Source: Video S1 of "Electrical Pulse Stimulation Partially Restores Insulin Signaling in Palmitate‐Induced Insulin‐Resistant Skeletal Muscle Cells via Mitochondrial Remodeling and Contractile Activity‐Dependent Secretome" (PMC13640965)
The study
The authors differentiate mouse C2C12 myoblasts into multinucleated myotubes, treat them with the fatty acid palmitate or a BSA control, with or without 24 h of electrical pulse stimulation used as an in vitro model of exercise, and measure insulin signalling, lipids, mitochondrial proteins and respiration, and the effects of secreted factors.

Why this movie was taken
It documents the stimulation protocol on fully differentiated myotubes in a 6-well dish fitted with electrodes. The protocol is bipolar pulses at 1 Hz, 2 ms long, 11.5 V. The view is a single panel of transmitted light with no fluorescent marker; colours are not reporters. No label, clock or scale bar is visible in the first and last frames. The file has 1000 frames. Not stated: whether these cells received palmitate, when in the 24 h they were filmed, whether the pulses run throughout the clip, the frame interval and the scale.

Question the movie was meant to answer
Do the cells move or change shape during electrical pulse stimulation, and if so, which ones, and with what timing?

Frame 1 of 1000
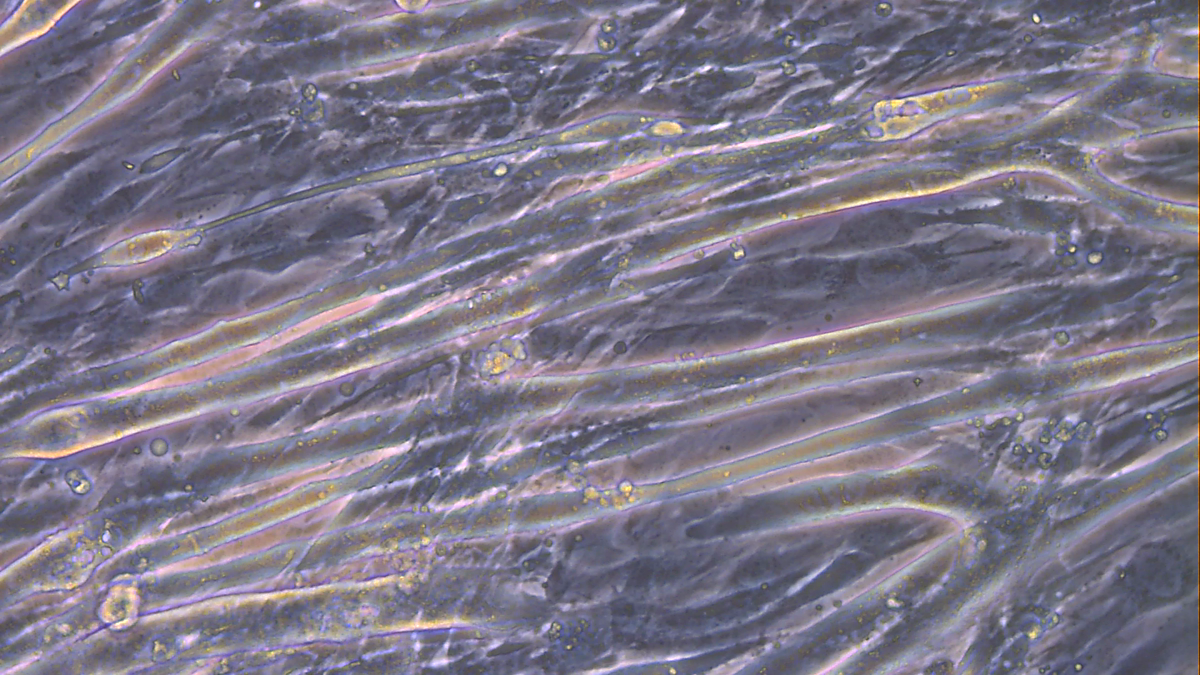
This is a culture of C2C12 muscle cells in which myoblasts have left the cell cycle and fused into long, multinucleated myotubes. The myotubes run roughly parallel as thick, smooth-edged cables, some bending or meeting near their ends. Between and beneath them lies a carpet of thin, flat cells, probably unfused myoblasts or reserve cells, which lack a mature contractile apparatus. Small refractile granules dot many myotubes; they could be lipid droplets or other vesicles, and without a lipid stain they do not reveal whether palmitate was given. The rounded, blistered bodies among the cables are probably dying cells or debris, while most myotubes look intact and attached.

In mature muscle, depolarisation of the membrane moves the voltage sensor Cav1.1, which opens RyR1 and releases calcium from the sarcoplasmic reticulum. Calcium binds troponin, myosin pulls on actin and the cell shortens; SERCA then pumps calcium back and it relaxes. Each 2 ms pulse should act only as a trigger, so a responsive myotube would twitch about once per second. The test is which myotubes have sarcomeres and calcium handling mature enough to follow, and whether neighbours are merely dragged along. Sarcomeres are not resolved here, and one still frame cannot separate rest from contraction.

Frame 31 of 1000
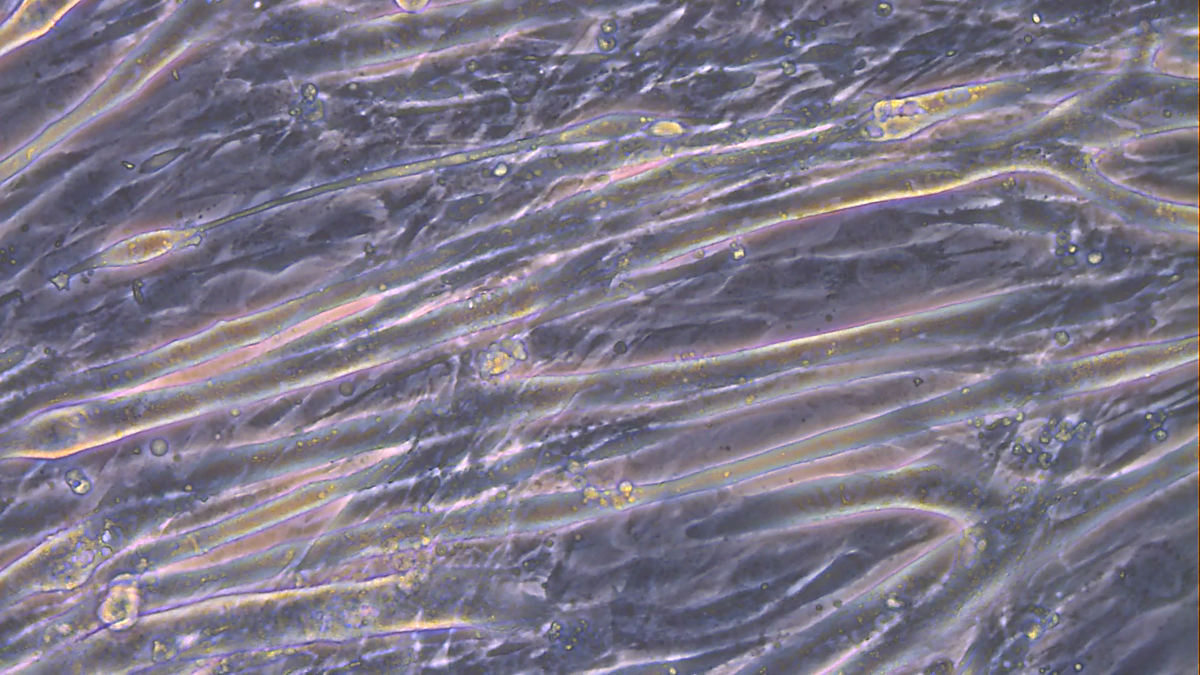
A group of neighbouring myotubes probably relaxes from one twitch and starts another. In this bundle, the granules and tapered tips slide a short way along the cells' long axis between frames 1 and 11, stay nearly still to frame 26, then are back at their first position by frame 31. A slower return, a long pause and a quicker jump are what a twitch cycle would give: SERCA lowers calcium and crossbridges release, then the next depolarisation reopens RyR1 within milliseconds. If so, frame 1 caught these cells shortened rather than at rest.

The spindle-shaped cell with the long process stays essentially still, which argues against a shift of the whole dish. The round vesicle and flat cells between the myotubes move with them, and the rounded body at the lower edge follows about a third as far as the vesicle, so these are probably dragged. One cycle of about 30 frames cannot prove pacing at 1 Hz without the frame interval, and a spontaneous twitch remains possible.

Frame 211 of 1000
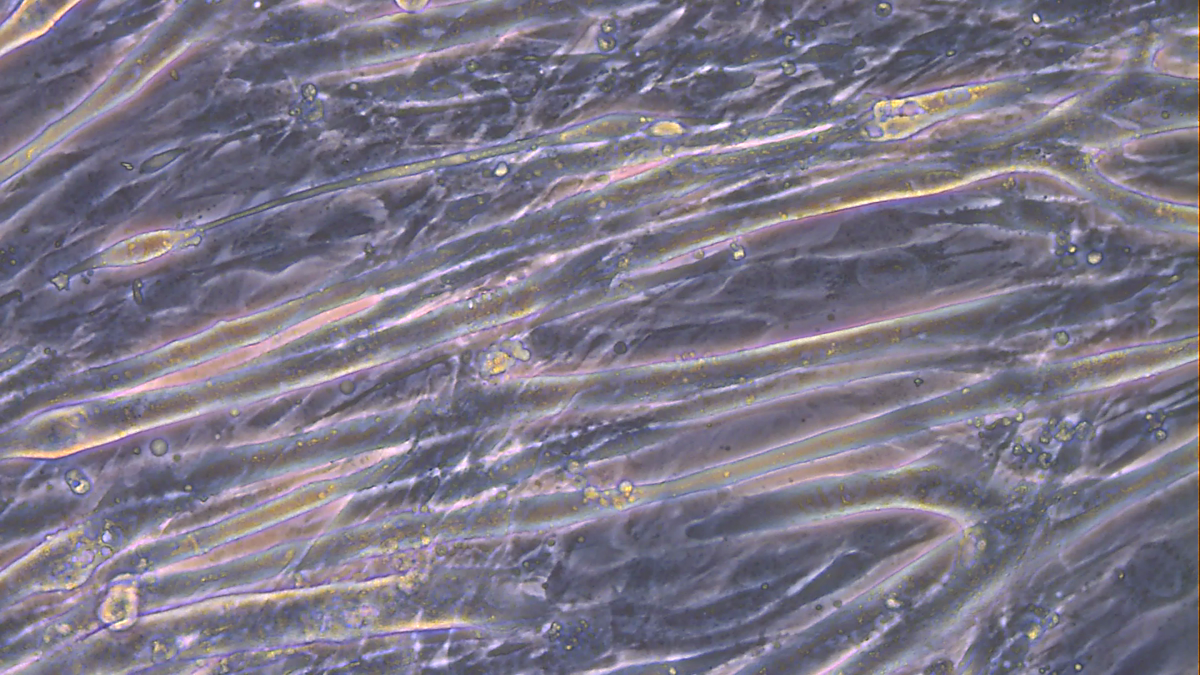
The same myotube bundle is still twitching with the same waveform, contracting six times between frames 31 and 211 at 30-frame intervals without a missed or extra beat. From frame 181, granules in the cables and the round vesicle between them slide back along the long axis over about ten frames, pause until frame 207, then jump to the shortened position by frame 211. Frames 31, 181 and 211 catch the bundle in nearly the same phase, as that cycle predicts. This favours pacing by the pulses over irregular spontaneous twitching, though in other C2C12 cultures a few myotubes also contract unprompted (PMC3534077), and the pulse times are not shown.

The fast jump and slower return fit rapid calcium release followed by SERCA uptake and crossbridge detachment. The bundle shows no obvious fatigue or contracture, since it reaches the same shortened position and the myotubes stay attached without new blebs. The spindle-shaped cell still barely moves, so the pull remains local.

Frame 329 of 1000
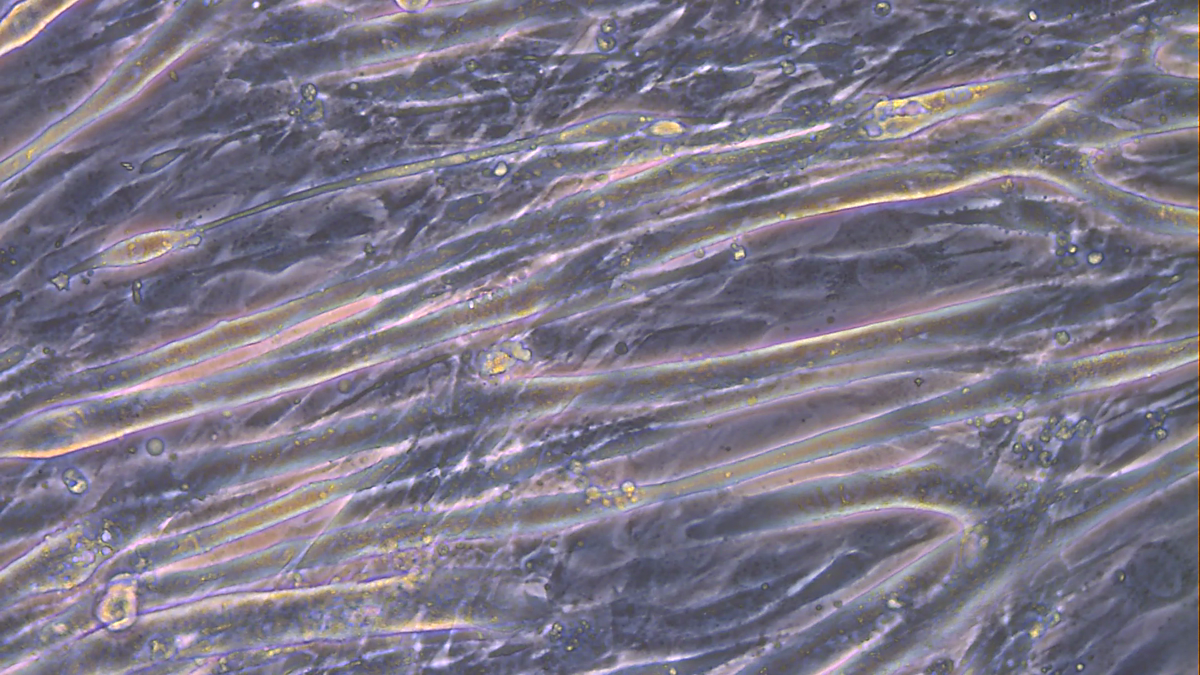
The bundle of myotubes is now at rest between twitches, so its difference from frame 211 is mainly one of contraction phase rather than lasting remodelling. Granules and the round vesicle between the cables jump along the long axis between frames 299 and 303, slide most of the way back by 307, and settle by about 310. They then stay nearly still through 329. The peak at 303 falls about three 30-frame cycles after 211, so the rhythm holds.

The long pause suggests that SERCA clears enough calcium for crossbridges to detach well before the next trigger, giving separate twitches rather than summation into tetanus. If each cycle is one 1 Hz pulse, shortening and recovery take roughly a third of a second. The broad cable end that bulges at 211 looks more drawn out now, as expected when a shortened cell lengthens again. The spindle-shaped cell still barely moves. Regular timing supports pacing, but without pulse marks it cannot exclude spontaneous beating.

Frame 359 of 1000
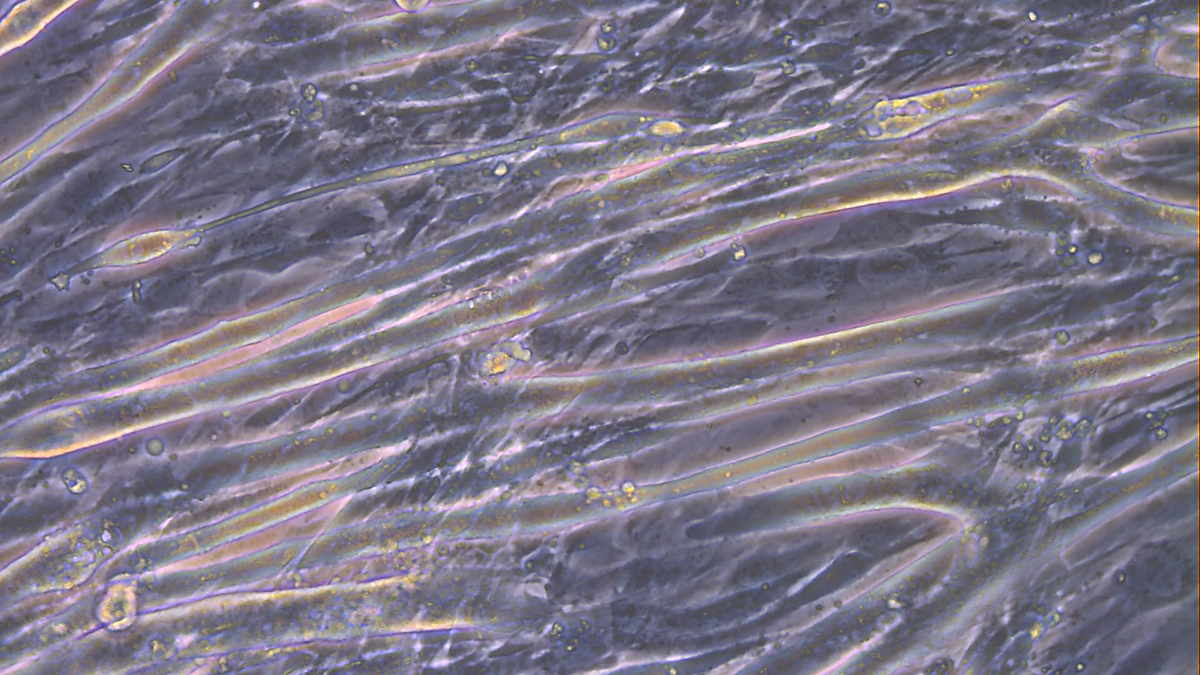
The myotube bundle completes one more twitch and is back at rest, so its cells return to essentially the same length after a full cycle. The round vesicle and the granules in nearby cables are displaced along the long axis at frame 334, nearly back by 339 and still from 344 to 359. The onset falls between 329 and 334, about 30 frames after the peak at 303, so the rhythm holds without a missed beat.

The return to the same resting position suggests that elastic recoil of the cells and their attachments re-extends the myotubes once calcium falls and crossbridges detach; neither calcium nor force is measured here. No residual shortening points to contracture over this cycle. Displacement differs locally: the vesicle beside the cables shifts by about a third of its own diameter, the rounded body at the lower edge about a third as far as that, and the spindle-shaped cell barely at all. That supports local contraction with passive dragging of nearby material, although pacing by the pulses remains an inference.

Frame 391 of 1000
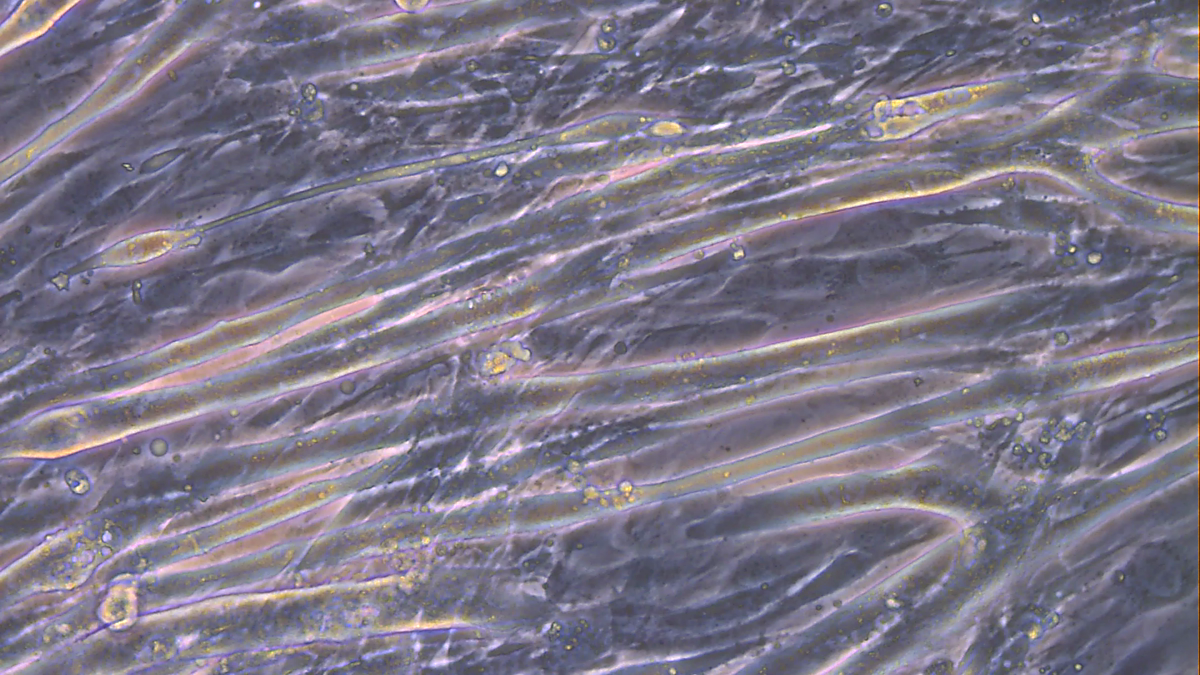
The myotube bundle completes one more twitch, rests, and is shortened again at frame 391. The round vesicle between the cables and its neighbouring granules are displaced along the long axis at frame 364, back by 370, still through 386, and displaced the same way at 391. The two contractions are roughly 27 to 30 frames apart, close to the earlier cycle given this sampling, so the bundle has followed each trigger without an obvious missed beat.

The broad cable end beside the bundle looks fuller again, by only a few per cent of its width, which fits a cell that thickens slightly as it shortens at nearly constant volume. The bend of the hairpin-shaped myotube also shifts, by nearly as much as the vesicle and in the same phase. Two separate sites moving together make a shared field stimulus likelier, but pulling by neighbours remains possible. The spindle-shaped cell still barely moves.

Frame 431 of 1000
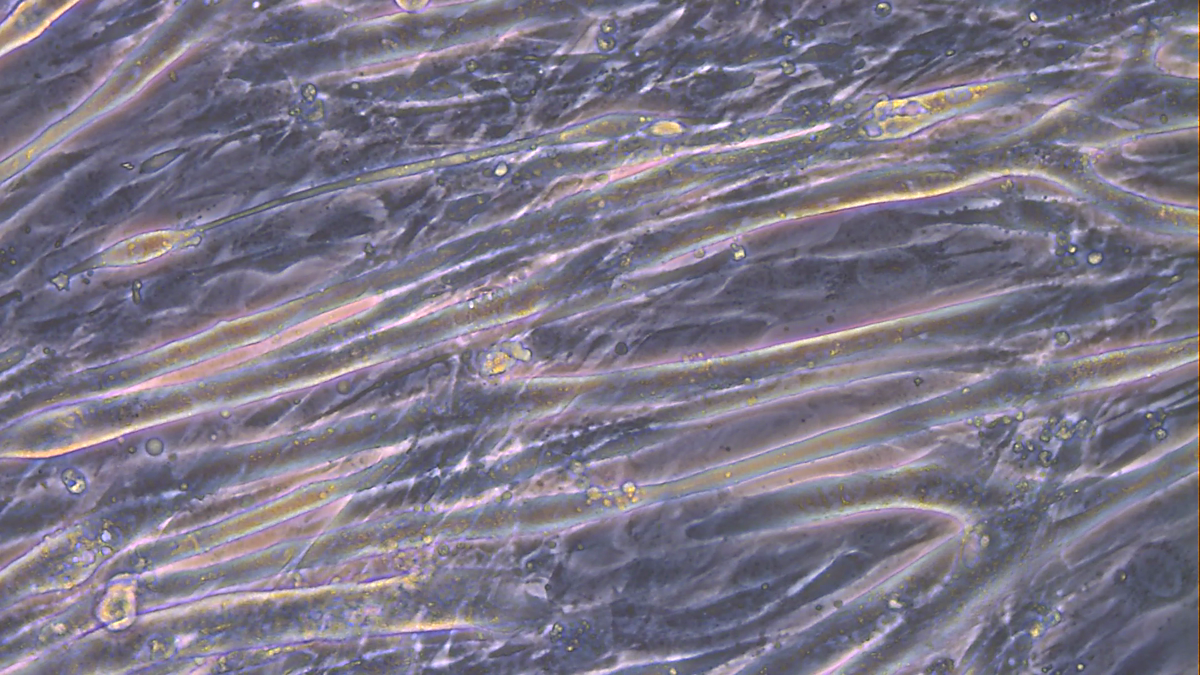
The myotube bundle relaxes from the twitch under way at frame 391, rests, and completes one more contraction by frame 431. The round vesicle between the cables returns to its resting place by 401, stays still through 416, jumps along the long axis by 420, holds there through 423, and is nearly back at 427 and 431. The displaced positions at 391 and 420 are about 29 frames apart, so the rhythm continues without an obvious missed beat. The brief plateau suggests that crossbridges stay engaged for a moment before SERCA uptake lets them detach.

Between 391 and 431, the granule cluster on the long myotube farther along the bundle shifts opposite to the vesicle, by about two-thirds as much. Structures drawn toward each other during contraction and parting at rest indicate true shortening between them, rather than sliding of the whole sheet. The rounded body at the lower edge follows the vesicle less strongly, and the spindle-shaped cell barely moves. Pacing remains likely, though the pulses themselves are not shown.

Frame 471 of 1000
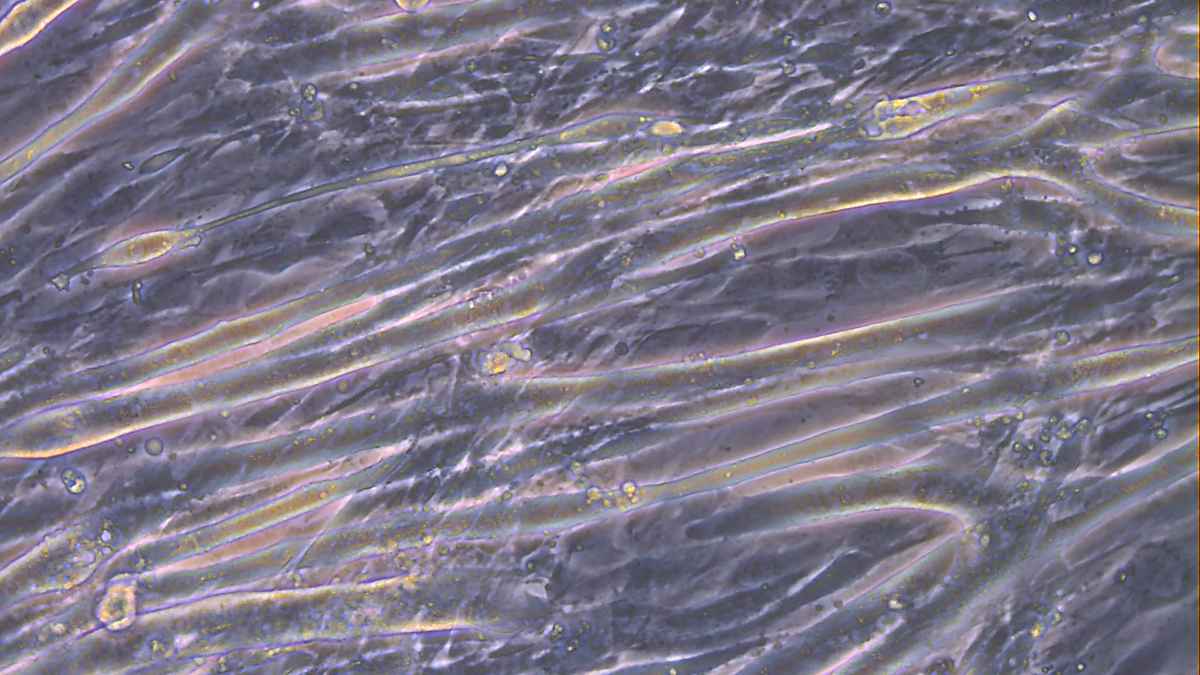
The myotube bundle contracts once more and relaxes fully, so frames 431 and 471 show nearly the same resting state on either side of a complete twitch. The round vesicle between the cables stays still through frame 449, is displaced along the long axis at 452, nearly back by 456 and at rest from 460 to 471. Movement is uneven along the bundle: a granule beside the upper cable travels nearly twice as far as the round vesicle, a smaller vesicle farther along less than half as far, and the rounded body about a third as far. Material between the granule and the smaller vesicle is therefore probably compressed by active shortening. The spindle-shaped cell barely moves, so the sheet is not carried as a whole.

The displaced positions at 211 and 452 are about eight 30-frame cycles apart, with no sign of accumulated drift. That steadiness favours an external pacemaker, probably the pulses, over spontaneous calcium oscillations, though it cannot exclude them.

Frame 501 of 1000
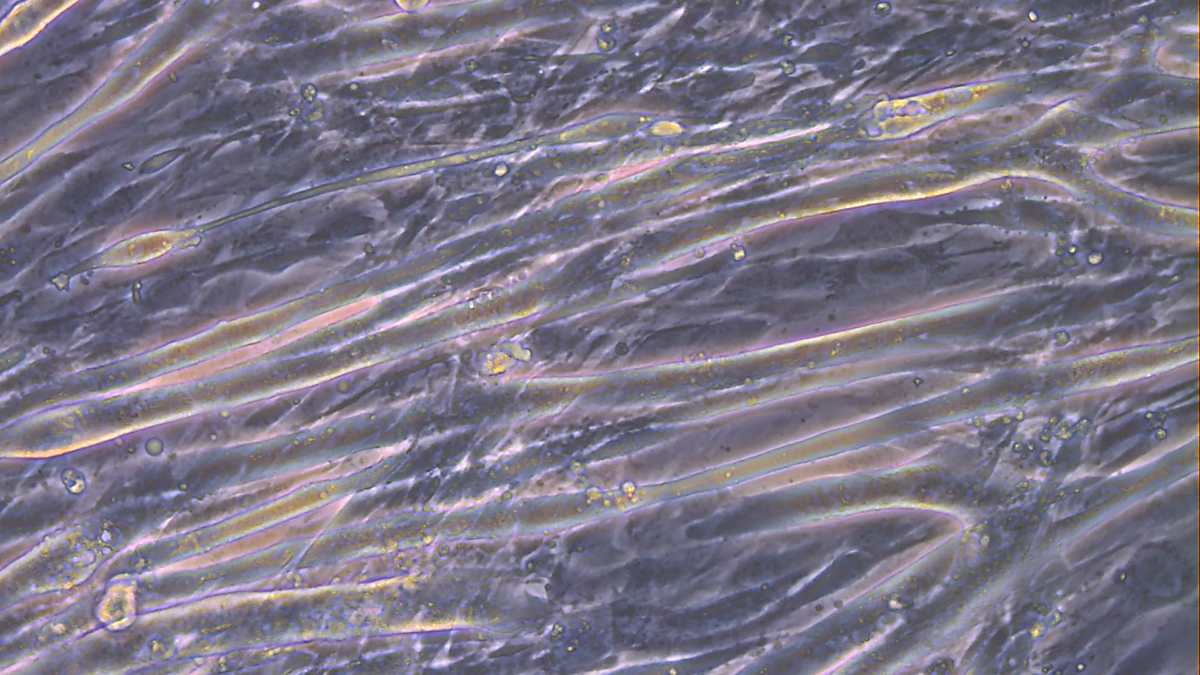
The myotube bundle fires one more twitch and relaxes completely, so frames 471 and 501 again show the same resting state on either side of a contraction. The round vesicle between the cables is still at 476, displaced along the long axis at 481, most of the way back at 486 and at rest from 491 to 501. The midfield cable contracts too: at 481 its granules slide toward the bundle nearly twice as far as the vesicle moves. The thick myotube at the corner near the spindle-shaped cell moves farther still and is mostly displaced at 489, so it relaxes more slowly; slower calcium clearance or slower crossbridge detachment could explain this. The spindle-shaped cell barely moves, as before.

Counted from the shortened state at frame 31, the one at 481 comes fifteen 30-frame cycles later, and those at 211 and 391 fall on the same grid. In other C2C12 cultures pulsed myotubes beat in step with the pulses (PMC3534077), so this strengthens the case for pacing. If the file plays in real time at 30 frames per second, which is not stated, the rate would be 1 Hz.

The unchanged rest position suggests that calcium reuptake keeps up with release at this rate. A clip this short cannot reveal slow fatigue over 24 h.

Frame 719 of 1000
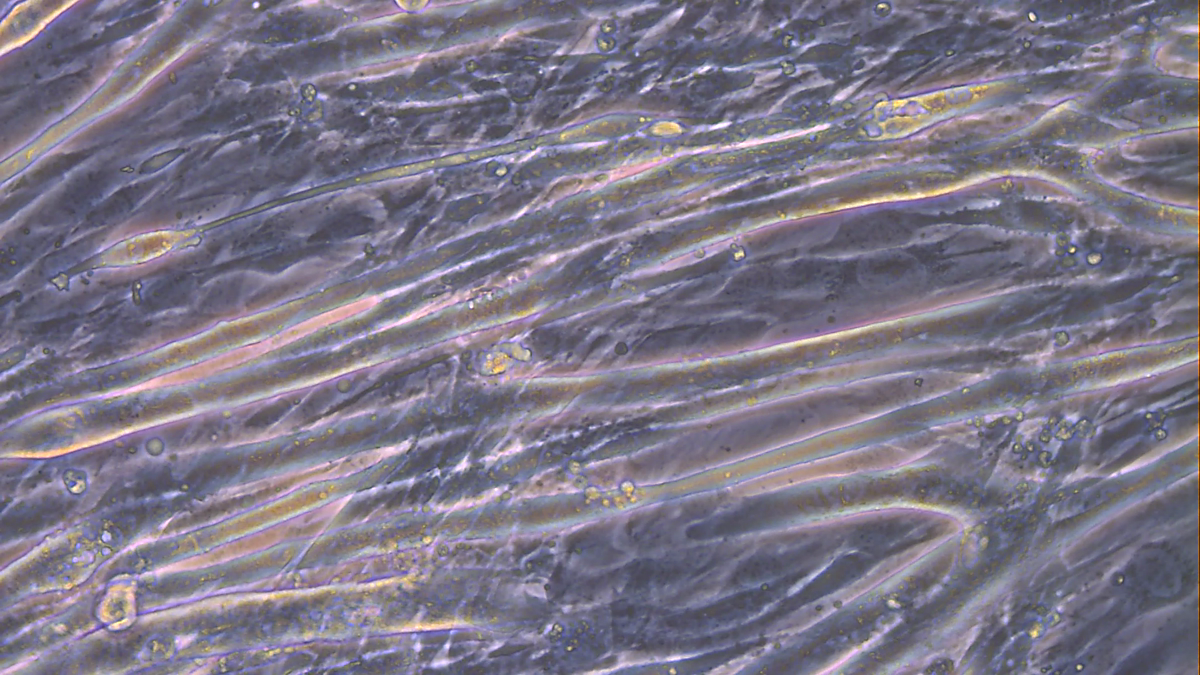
The myotube bundle is still contracting on the same beat and relaxing fully, so frames 501 and 719 show almost the same resting length. It fires seven more times between them, every 30 frames and without a missed or extra contraction. In the last of these, the round vesicle between the cables is at rest at frame 689, displaced along the long axis at 693, nearly back by 697 and still from 700 to 719.

The brief excursion and long rest still fit a calcium transient that SERCA clears well before the next trigger. A small granule beyond the vesicle shifts the same way, while the tip of the lower myotube moves much less and the spindle-shaped cell hardly at all. The strongest shortening may therefore lie farther along the bundle, pulling on softer material here. Not every myotube need be contracting, and the steady beat favours pacing without proving it.

